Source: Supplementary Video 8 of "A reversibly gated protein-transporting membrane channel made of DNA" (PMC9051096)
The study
The authors build a DNA origami structure ("LGC") designed as a wide membrane channel, in versions with no lid, a closed lid or an open lid, and test how each behaves with artificial lipid membranes. No living cells are filmed.

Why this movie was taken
It is the no-lid control of the protein assay. Giant unilamellar vesicles (GUVs; POPC lipid, prepared with sucrose solution inside) are mixed with GFP (about 2 µM, added to the outside solution) and about 20 nM of the no-lid structure carrying cholesterol anchors (LGC-N +chol). Green is GFP; red is the dye-labelled DNA structure (Cy5 according to the paper's GFP figure). The lipid itself is not described as labelled. Single-panel confocal view, 40x objective, 37 °C. Printed clock (hh:mm) runs from 00:00 to 03:00; 13 frames, so probably about 15 min apart. A scale bar is drawn, but its length is not stated for the movie.

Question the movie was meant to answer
Where are the GFP and DNA-structure signals relative to the vesicles, and does either change over 3 h, in which vesicles and when?

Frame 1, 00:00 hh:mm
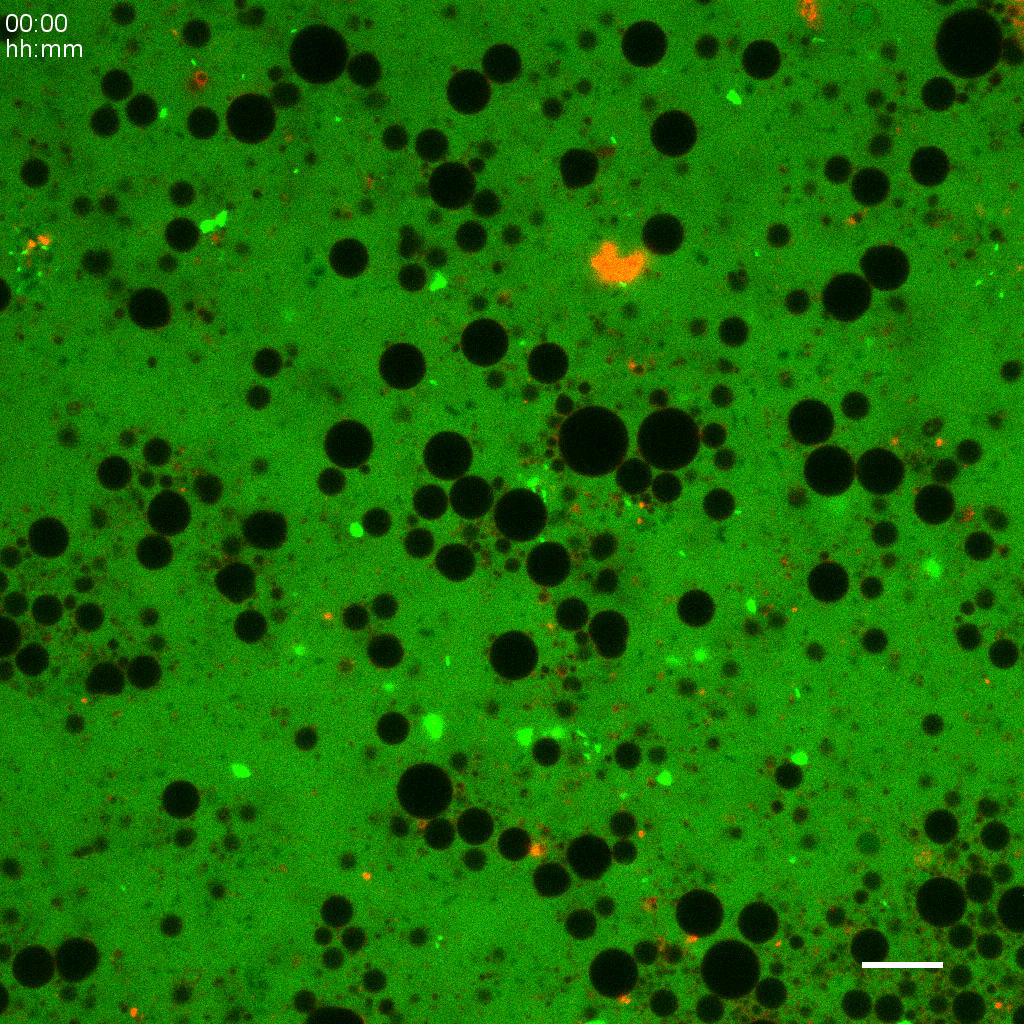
Each vesicle is a closed POPC bilayer around a sucrose solution, with no metabolism or transport proteins of its own. GFP, a folded barrel roughly 2-3 nm wide and 4 nm long, is known not to cross an intact bilayer at any useful rate, so it should enter only through a large pore or a membrane rupture. The no-lid DNA structure is meant to supply that pore: its cholesterols should anchor it to the outer leaflet, and its wide, uncovered channel must then span the membrane. The experiment tests whether anchoring leads to such a path, which would let GFP diffuse down its gradient until the lumen matches the outside.

At the start the membranes are still holding that gradient. GFP fills the surrounding solution, while nearly all the lumens in sharp focus remain dark. Many small vesicles look grey, probably because they lie partly out of the focal plane; a very few discs are close to background and could already be leaky. The DNA structure gives faint rims on some larger vesicles, suggesting that binding has begun, but much of its visible signal sits in clumps, including one large aggregate beside a vesicle. GFP also forms bright clumps. Bound structure alone does not show that a channel is open.

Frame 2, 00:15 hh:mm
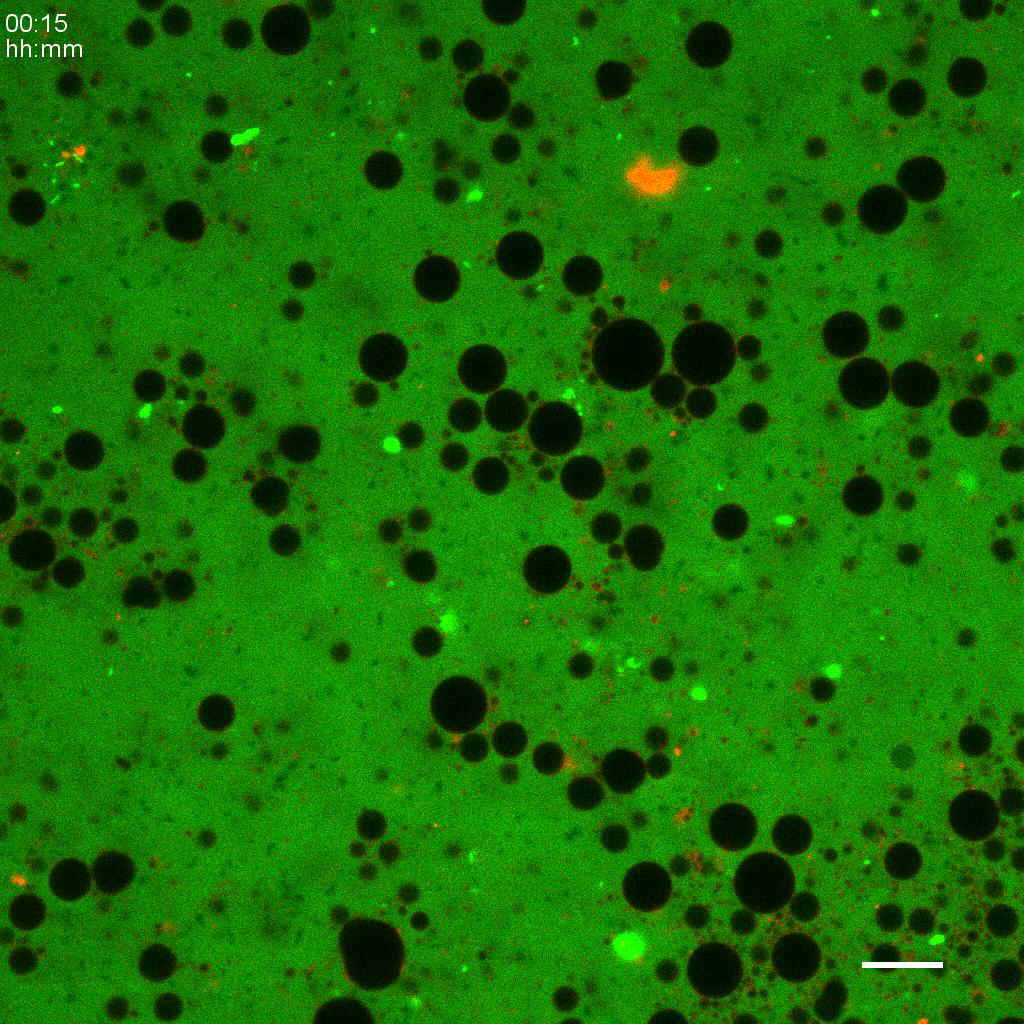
The vesicles still hold their barrier against GFP, while more of the DNA structure seems to be reaching their membranes. Once the shift of the whole field is allowed for, the same vesicles can be matched, and essentially every large, sharply focused lumen is as dark as before. The structure's rims are somewhat clearer, for example around the two largest neighbouring vesicles, as expected if cholesterol anchoring continues from solution, although a small focus change could also sharpen them.

Binding therefore appears to come before any detectable passage. Either the bound structures have not yet inserted, or each vesicle has too few open pores: by a rough estimate, one channel tens of nanometres wide would need about an hour to fill a vesicle 10 µm in radius, and much less for a small one. One small disc that was already near background remains so, with no visible further filling; it may have leaked before imaging.

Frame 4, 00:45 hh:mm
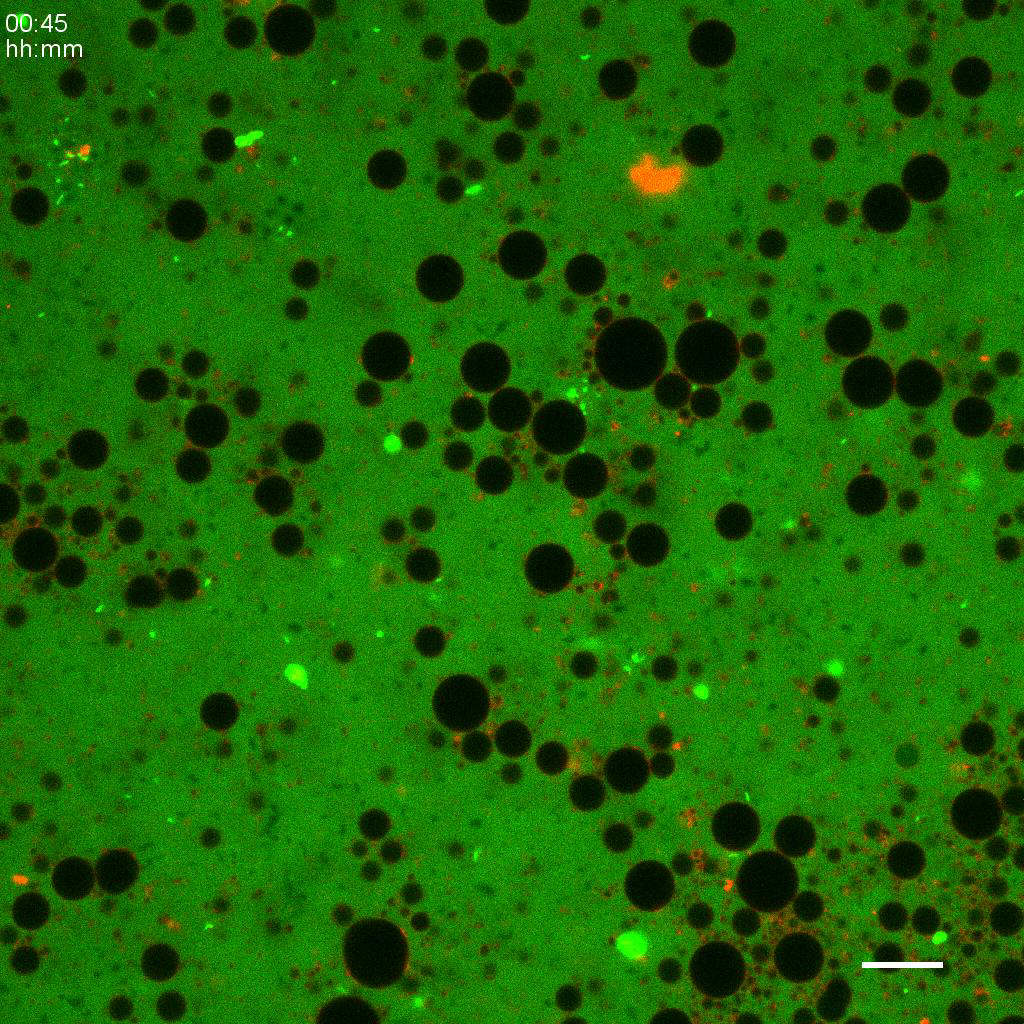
The membranes gain more DNA structure but still exclude GFP. Thin rims of the structure now outline many large vesicles, and small vesicles in the crowded clusters are edged too. This progressive gain fits continued cholesterol anchoring from solution better than a focus change alone. Yet all the large, sharp lumens stay dark, and the one pale small disc remains near its earlier level. Attachment is therefore running well ahead of any visible protein passage; much of the bound structure probably sits on the outer leaflet without spanning the bilayer, though a few recent openings in large vesicles would not show yet.

A few slack vesicles also become rounder, including the large lopsided one and two oval ones near the middle. Their lumens stay dark, so GFP-sized leaks are not needed: water crossing the bilayer during slow osmotic adjustment probably tightens them, although loss of excess membrane area could do the same.

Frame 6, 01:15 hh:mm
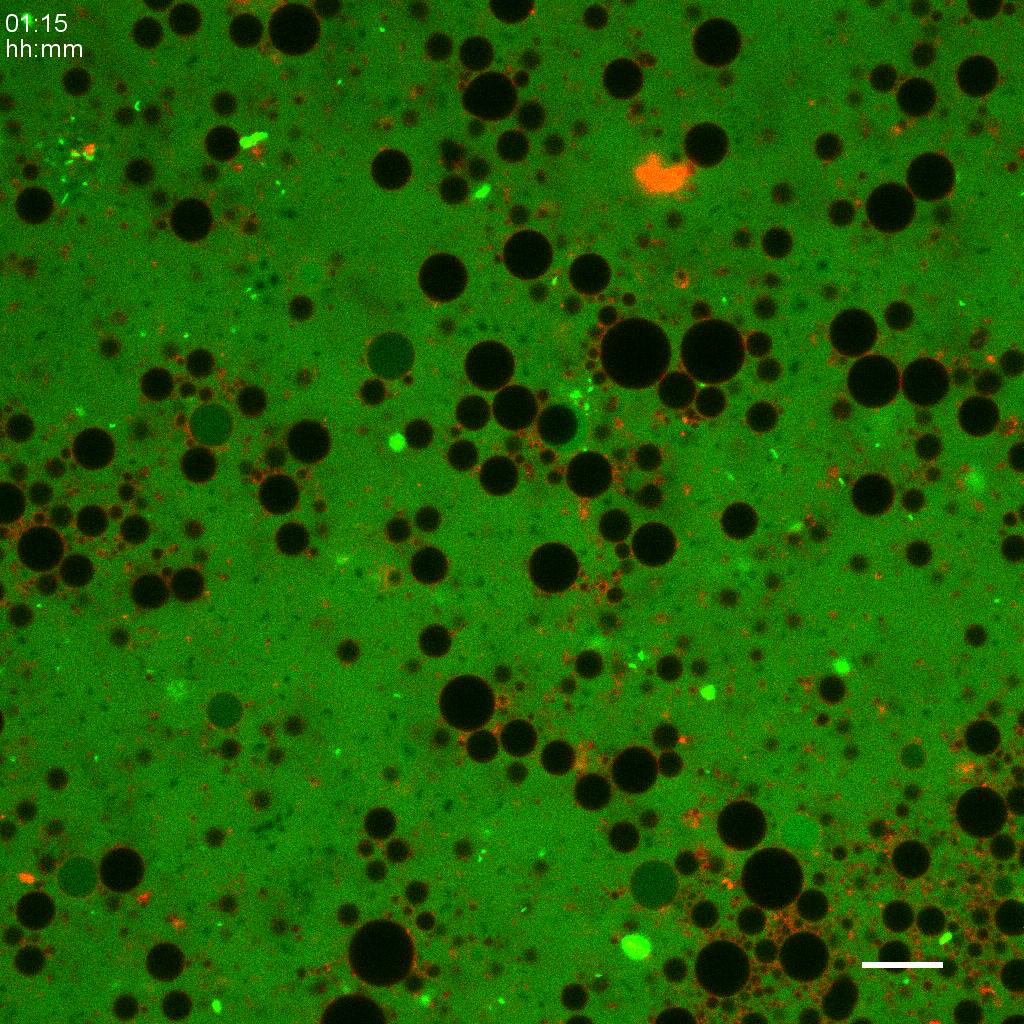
The barrier has now failed in a minority of vesicles, so GFP is passing into lumens about an hour after the structure began to bind. One vesicle in the lower-right group went from dark to the outside level by 01:00; it stayed round but drew in slightly. By 01:15 at least five more have filled to roughly 40-60% of the bath level, and a small one left of the centre matches the bath, while close neighbours with similar rims remain dark. Binding is therefore not enough; opening seems to be a rare, independent event in each membrane. Each partly filled lumen is evenly lit because GFP should mix inside within seconds, leaving membrane entry as the limiting step. The two that filled completely are well below the size of the big pair, so by the earlier estimate one or a few wide channels could be enough, although a larger, brief defect would also do it. Intact outlines argue against lasting rupture.

Near the middle, one vesicle fills around a smaller dark disc, probably a nested vesicle whose membrane the structure has not opened. The small disc that was pale earlier barely changes, perhaps because its path resealed.

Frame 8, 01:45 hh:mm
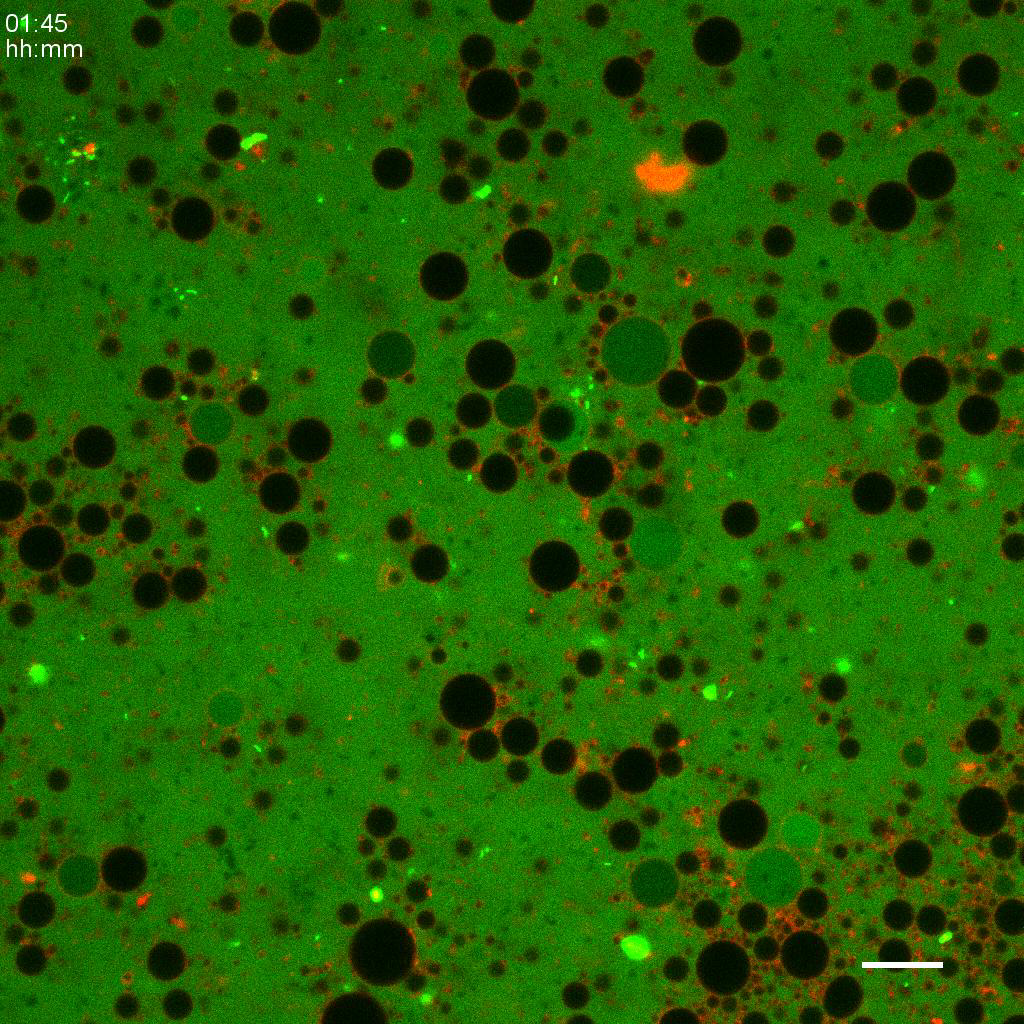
Membrane opening is spreading vesicle by vesicle, and it reaches even the largest ones. By 01:30 GFP has partly filled two more large lumens, one of them beside the early leaker in the lower-right group. By 01:45 at least four others have gone from dark to part or fully filled, including one of the two largest neighbours at about 70%; its equally large partner, with a similar rim, still excludes GFP.

After entry the vesicles diverge. The lower-right one keeps brightening, and another below the centre nearly reaches the bath level within 15 min. Of the five that were part-filled at 01:15, two climb steadily, from about 55 to 72% and from 52 to 81% of the bath, so their paths have stayed open; the other three hold near 40, 50 and 60%, so their paths have probably narrowed, closed or clogged. The membranes therefore seem to carry both lasting and short-lived openings. The fast filling of one of the biggest volumes suggests several channels opening together or a larger, brief defect there. Two oval vesicles round up while still dark, so tension from water entry may contribute. The inner vesicle stays dark inside its nearly filled host.

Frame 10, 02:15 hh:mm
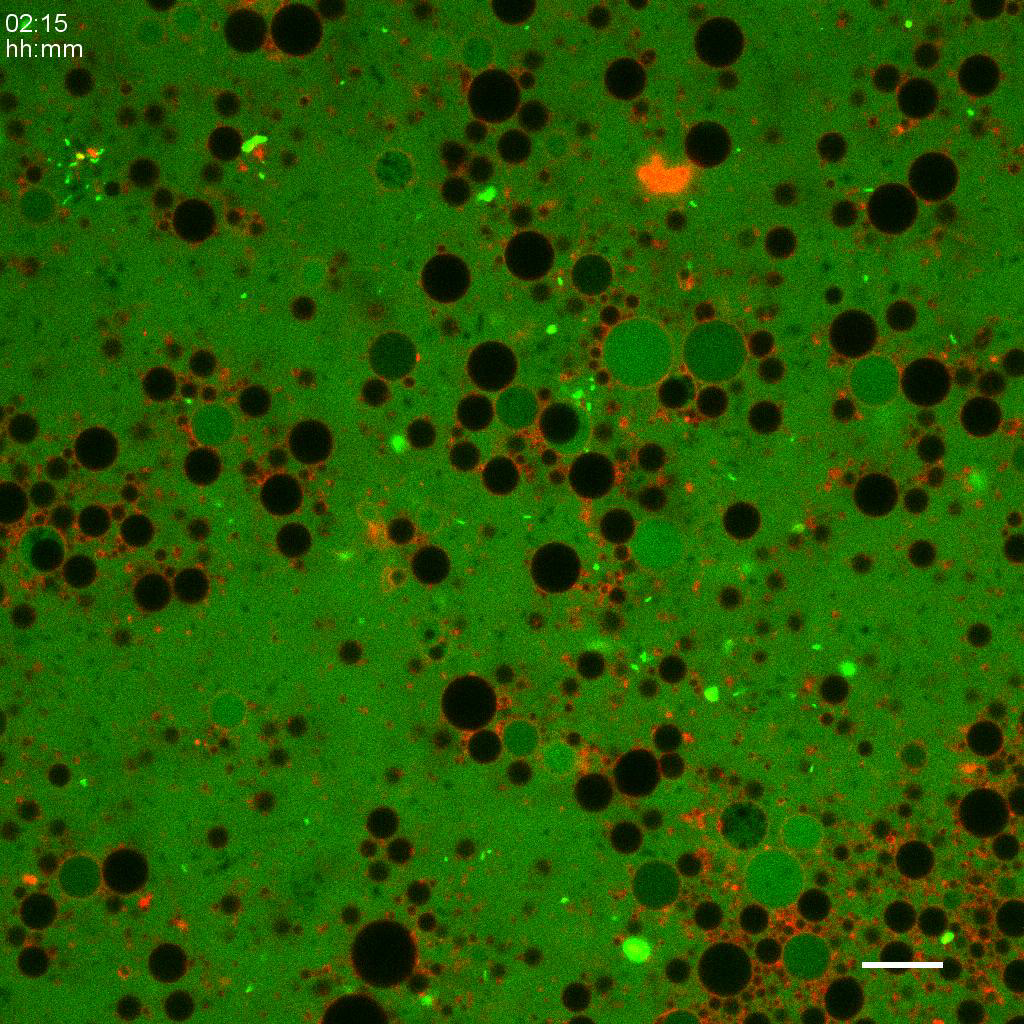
Openings keep arising one vesicle at a time, and the most recently filled lumens show that many vesicles enclose others. By 02:00 GFP had entered several dark lumens, including two neighbours in the chain below the centre. By 02:15 it had also entered the equally large partner of the big pair and a large vesicle in the lower-right cluster.

In at least two filling vesicles GFP flows around many small dark spots, and elsewhere, as in the left-hand cluster, around one large dark disc. These are probably nested vesicles whose own bilayers remain sealed. They show no clear structure rims, and filled lumens gain almost no structure signal, so the outer opening passes GFP but little of the much larger DNA structure, which argues against wide, lasting tears.

The first of the big pair brightened from 01:45 to the bath level, so its path evidently stayed open. A vesicle beside the nested host near the middle behaved differently: it was about 37% filled at 01:45, unchanged at 02:00, then jumped to nearly 70% by 02:15. A path that shuts and later reopens, or a second independent opening, would give that step. A few other dim lumens still hardly gain. Most vesicles remain dark despite rims.

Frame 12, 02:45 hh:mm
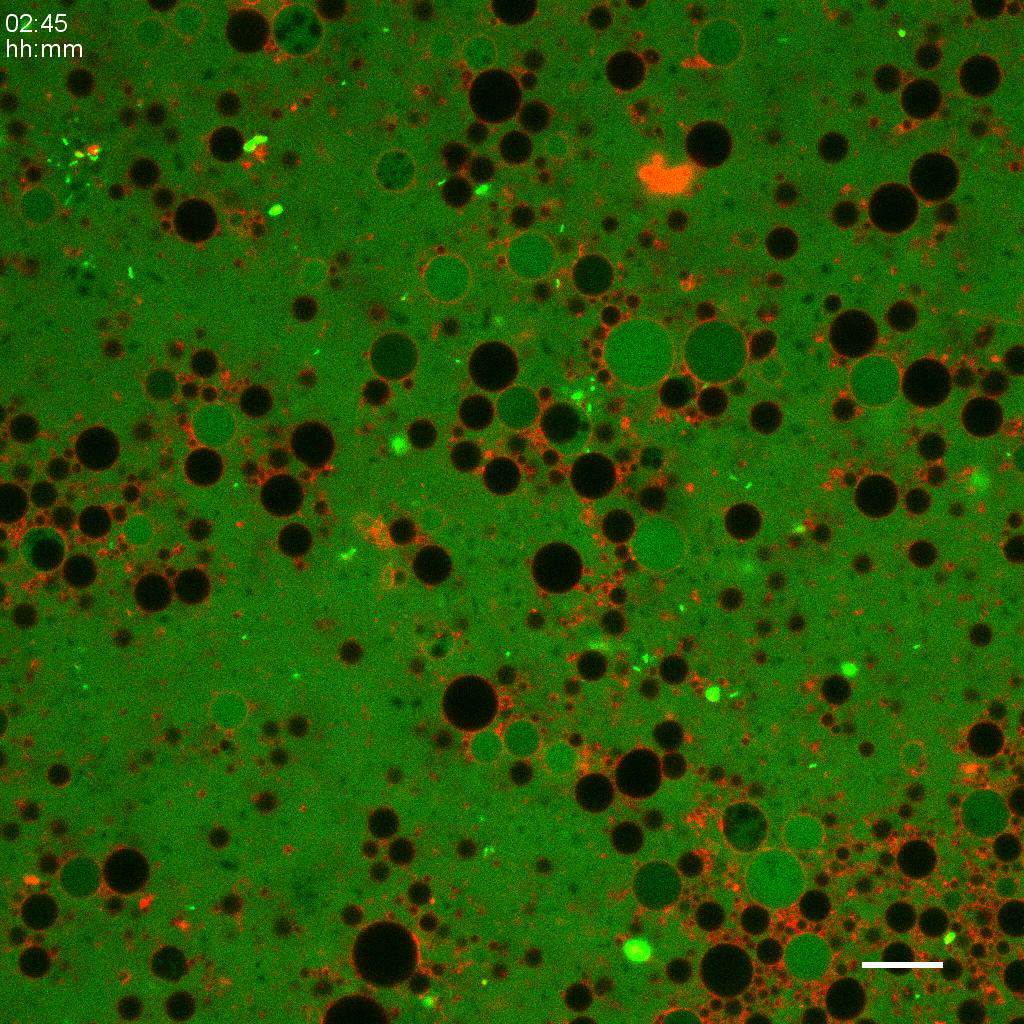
Membranes keep opening independently, and new leaks appear across the field rather than spreading from one cluster. By 02:30 GFP had entered at least four more large dark lumens; one left of the upper centre rose almost to bath level within a single interval. Its similarly sized neighbour still excluded GFP then, but had filled by 02:45, as had a small vesicle in the chain below the centre and another in the left-hand cluster. They stay round and retain structure rims, but they do not quite keep their size: as GFP enters, the rim draws in, typically by about 4% in radius, while vesicles that stay dark hold theirs. The membranes were probably stretched, and the opening lets some contents and tension out before, in some cases, resealing. That fits brief openings better than bursting, though lasting channels could also relieve tension.

The big pair shows both outcomes: the first vesicle stays near equilibrium, while its partner has stalled near three-quarters, so its path has probably closed or clogged. A lower-right vesicle, by contrast, kept filling. Near the lower-left edge one vesicle fares worse: its dark lumen has shrunk, lost its smooth outline and become mottled. Near the top, GFP now surrounds several dark, probably nested vesicles, whose membranes remain sealed. Rather more than a third of the large vesicles have now opened; most rimmed ones are still dark, and this movie alone cannot exclude lipid defects.

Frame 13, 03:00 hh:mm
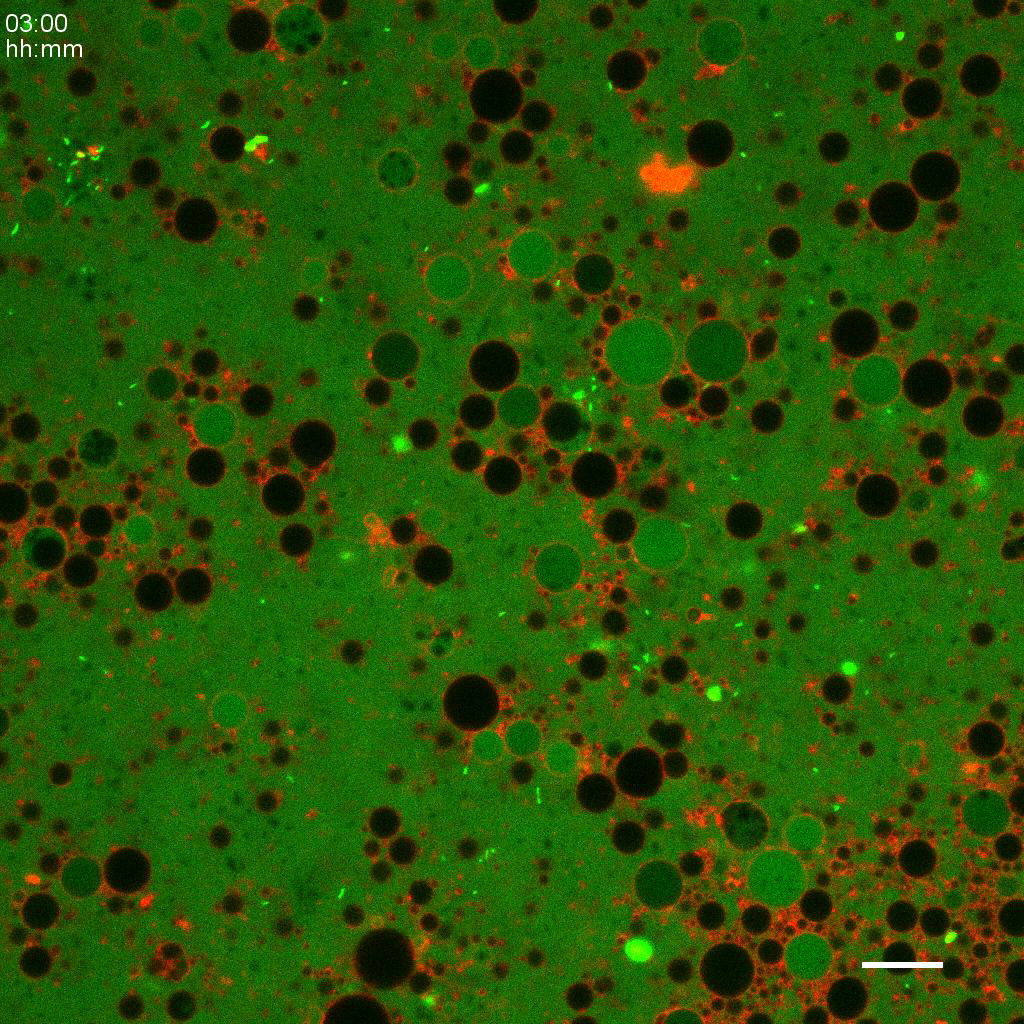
Membranes are still opening at the end of the experiment, and at least one vesicle now fails outright. GFP has entered three more lumens: a large one just below the centre, evenly lit at about four-fifths of the bath level, one above the left-hand cluster and a small one toward the right. The last two fill unevenly around darker patches, probably still-sealed nested vesicles. All three keep their round outlines, as a pore or brief defect predicts, and the large one draws in a little as it fills, like the earlier leakers.

Near the lower-left edge, by contrast, the vesicle that was shrinking and mottled at 02:45 has become a clump of small dark vesicles edged with DNA structure. Its outer membrane probably burst, exposing nested vesicles to structure they had been shielded from. So rupture does occur, though it cannot explain the many vesicles that fill intact.

The big pair still differs, one near bath level and its partner stalled. After 3 h about four in ten of the larger vesicles have opened, while most rimmed ones still exclude GFP: binding is widespread, but effective opening remains sporadic. The paper's closed-lid movie shows rims at least as clear, yet nearly all its vesicles of this size stay dark, so in these membranes an uncovered channel probably matters more than damage from binding alone.

